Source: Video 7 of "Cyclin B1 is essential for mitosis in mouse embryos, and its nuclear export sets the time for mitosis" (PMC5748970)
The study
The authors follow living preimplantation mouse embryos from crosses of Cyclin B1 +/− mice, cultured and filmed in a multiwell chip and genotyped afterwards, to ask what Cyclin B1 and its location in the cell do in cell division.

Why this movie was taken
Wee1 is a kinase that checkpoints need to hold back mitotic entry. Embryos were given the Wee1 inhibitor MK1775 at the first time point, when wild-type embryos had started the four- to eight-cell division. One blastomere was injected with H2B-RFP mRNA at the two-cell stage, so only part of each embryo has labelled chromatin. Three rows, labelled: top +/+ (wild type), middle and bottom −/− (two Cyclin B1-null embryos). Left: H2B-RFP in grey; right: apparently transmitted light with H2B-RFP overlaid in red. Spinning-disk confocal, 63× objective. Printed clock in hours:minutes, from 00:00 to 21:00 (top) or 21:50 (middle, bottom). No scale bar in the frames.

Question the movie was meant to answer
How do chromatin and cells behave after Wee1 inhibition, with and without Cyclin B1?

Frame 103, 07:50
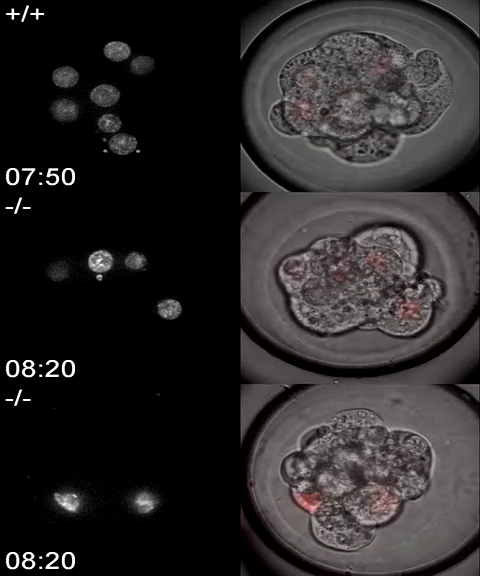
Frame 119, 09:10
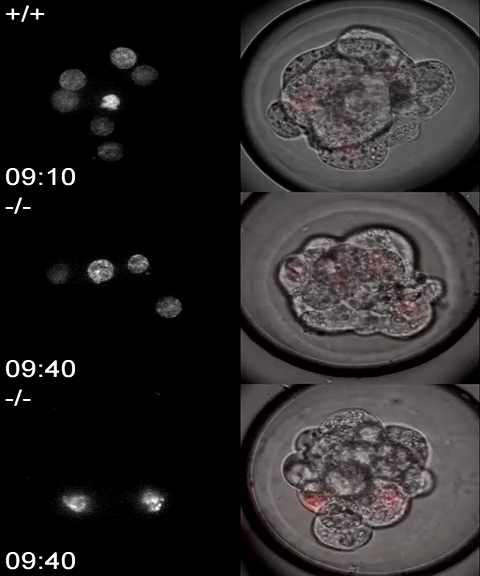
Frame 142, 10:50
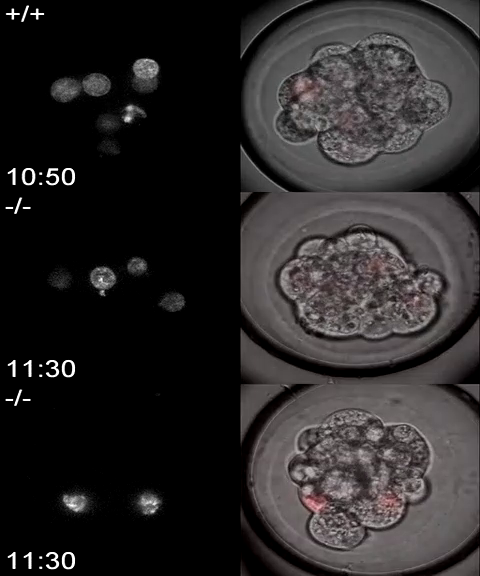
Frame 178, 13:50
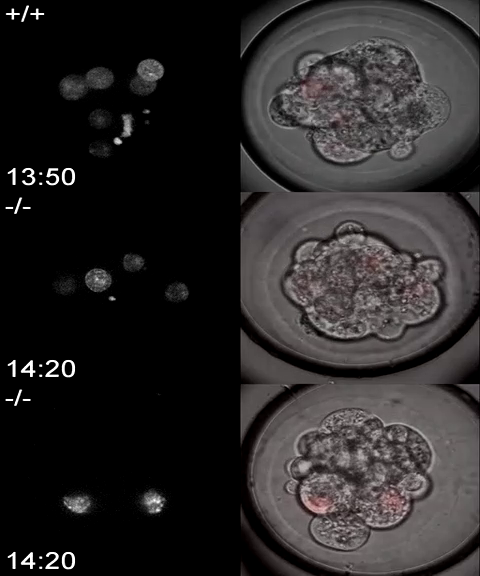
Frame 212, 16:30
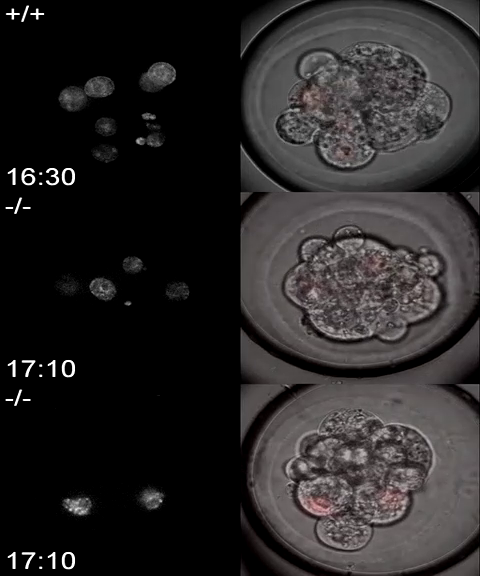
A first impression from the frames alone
A five-hour second mitosis ends in several chromatin bodies built from groups already off the plate. Frames: chromatin compacts at about 09:00, breaks into a few thick clumps by 10:10, alternates between compact and bar-like forms with changing satellite pieces, and forms a bar at 13:50-14:00. It exits by about 14:30 into unequal bodies that persist to the end. No two equal sets appear. Inference: a long checkpoint arrest followed by slippage, with envelopes forming around uncongressed groups. Progressive scattering could also be cohesion fatigue, in which long spindle pulling separates chromatids before anaphase, or fragments from under-replicated DNA. Established: MK1775 has been reported to inhibit PLK1 too, which could impair alignment.

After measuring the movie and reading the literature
Second division fails under a Wee1 blocker
In one cell of a normal mouse embryo given a Wee1 blocker, a second division began about seven hours after the first, lasted about five and a half hours with some chromosomes away from the main group, and left unequal pieces of nucleus instead of two daughter nuclei.

What cannot be tested comes first. This cell carries H2B only, so unfinished replication, checkpoint arrest and slippage are inferences, and the image at 14:10, just before exit, is missing. The count is one cell in one wild-type embryo, 1 of 7 labelled nuclei.

The event itself is real. A daughter of the first anaphase (02:00) starts condensing at 08:50 and is compact at 09:00. It falls into clumps by 09:50-10:10, makes a bar with satellites at 11:30-11:50, compacts, and makes another bar at 13:50-14:00. At 14:30 there are four unequal bodies, two of them where satellites had been. From 11:30 to 14:20, 10 of 10 measurements show 6-29% of signal outside the main mass, but at 09:40, 10:50 and 11:10 everything is joined. The whole takes about 330-340 min. A control mitosis in Video 2 takes about 40 min, and the paper's mean is about an hour.

The likeliest account is ordinary for this drug: early entry, probably before DNA copying ended, then failed segregation. Entry came about 410 min after anaphase, against some 525-680 min normally needed for G1 plus S, and the authors' Fig 4C shows that such cells enter from mid-S, late S or G2. HeLa cells in MK-1775 spend a median 203 min in mitosis, mostly fail to align and exit without segregation. Mouse two-cell embryos can be delayed about as long by nocodazole.

Several results go against that reading. About a third of the entering cells in Fig 4C were in G2. In this same embryo 1 of 4 first-round mitoses also ended in one nucleus, and the first-round mitoses took about 100-130 min, so the drug may impair mitosis even after full replication, as in HeLa. At exit the main mass halves while satellites brighten, so a disordered anaphase is possible; brightness is too unstable to decide. The largest body re-expands, then fades, so death after exit is possible. I put early S-phase entry at 65%, slippage at 60%, both at 45%.

Fig 2C prints the cell at 10:10 and 21:00 without comment. The nearest work, PMC5650293, already reports this outcome with counts and markers. What is left is one unmarked example in a mouse blastomere: a modest result.

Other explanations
1. Disordered or multipolar anaphase at 14:10-14:30 instead of slippage (35%). For: main mass falls 20.3k to 10.4k while both satellites gain and an arc appears. Against: satellites existed before; brightness varies strongly without exit; no cleavage can be assigned. Not excluded.

2. Direct MK1775 effect on mitotic exit with spindle collapse, without under-replication (30% as main cause of the delay, and a likely contributor). For: fully replicated HeLa cells arrest with a median 220 min; bar and compact forms alternate; first-round mitoses are slow and 1 of 4 fails. Against: a much longer and clumpier second mitosis.

3. Centromere fragmentation or under-replicated pieces (about 40%, as the mechanism inside the preferred reading). Reported with MK-1775. Untested: no centromere label.

4. Cohesion fatigue as main cause (10-15%). For: long arrest. Against: clumps apart at 09:50-10:10, within about 80 min, and bars reform. Untested.

5. PLK1 off-target (10%). Untested; I did not find the dose in the passages read. A paper seen only as title and abstract opening (PMC6627824) argues that Wee1 is the main target at therapeutic doses.

6. Cell death: as the sole account 8%, after exit 40%. For: compact bright bodies and loss of the largest body late. Against as sole account: bars reform and the main body re-expands first. No death marker.

7. Movie artefact (<3%): real 10-min images, and neighbouring nuclei keep their form.

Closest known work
PMC5650293 (opened in part) is nearest. HeLa cells from G1/S into MK-1775 stay in mitosis a median 203 min against 60 min; most do not align and exit without segregation; centromere fragmentation; 6 of 7 tracked cells die later. Same drug and outcome; differs in being human cancer cells with markers and counts. Left as new: one unmarked example in a mouse blastomere, about 330 min.

PMC10965688 (opened in part): nocodazole-treated mouse 2-cell embryos take about 293 against 63 (text prints %, evidently minutes), so hours-long delay in blastomeres is known. Different insult and stage.

PMC6756125 (opened in part): Cdk1-AF causes premature mitotic events in S phase, DNA breaks and early embryonic lethality. Same pathway; no live blastomere mitosis in the passages read.

PMC6627824 and PMC6811537 (not opened; titles and abstract openings only): Wee1 versus PLK1 targeting; tetraploid mouse blastomeres.

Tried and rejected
Brightness as a test of whether the plate split at exit: rejected, since total signal varies almost 2-fold and a satellite 2.5-fold before exit. Cleavage furrow in transmitted light: borders cannot be assigned. Whole-field threshold count mixed in neighbours, so crops were used; 07:50 and 08:20 windows are discarded, and some late components in a check are neighbours. No other MK1775 movie exists for a repeat. Searches for Wee1 inhibition in mouse preimplantation mitosis gave no direct match in abstracts, which is not proof of absence. Correction to my first report: it said chromatin was off the plate throughout and put the whole chain at 75%; the measurements support neither.

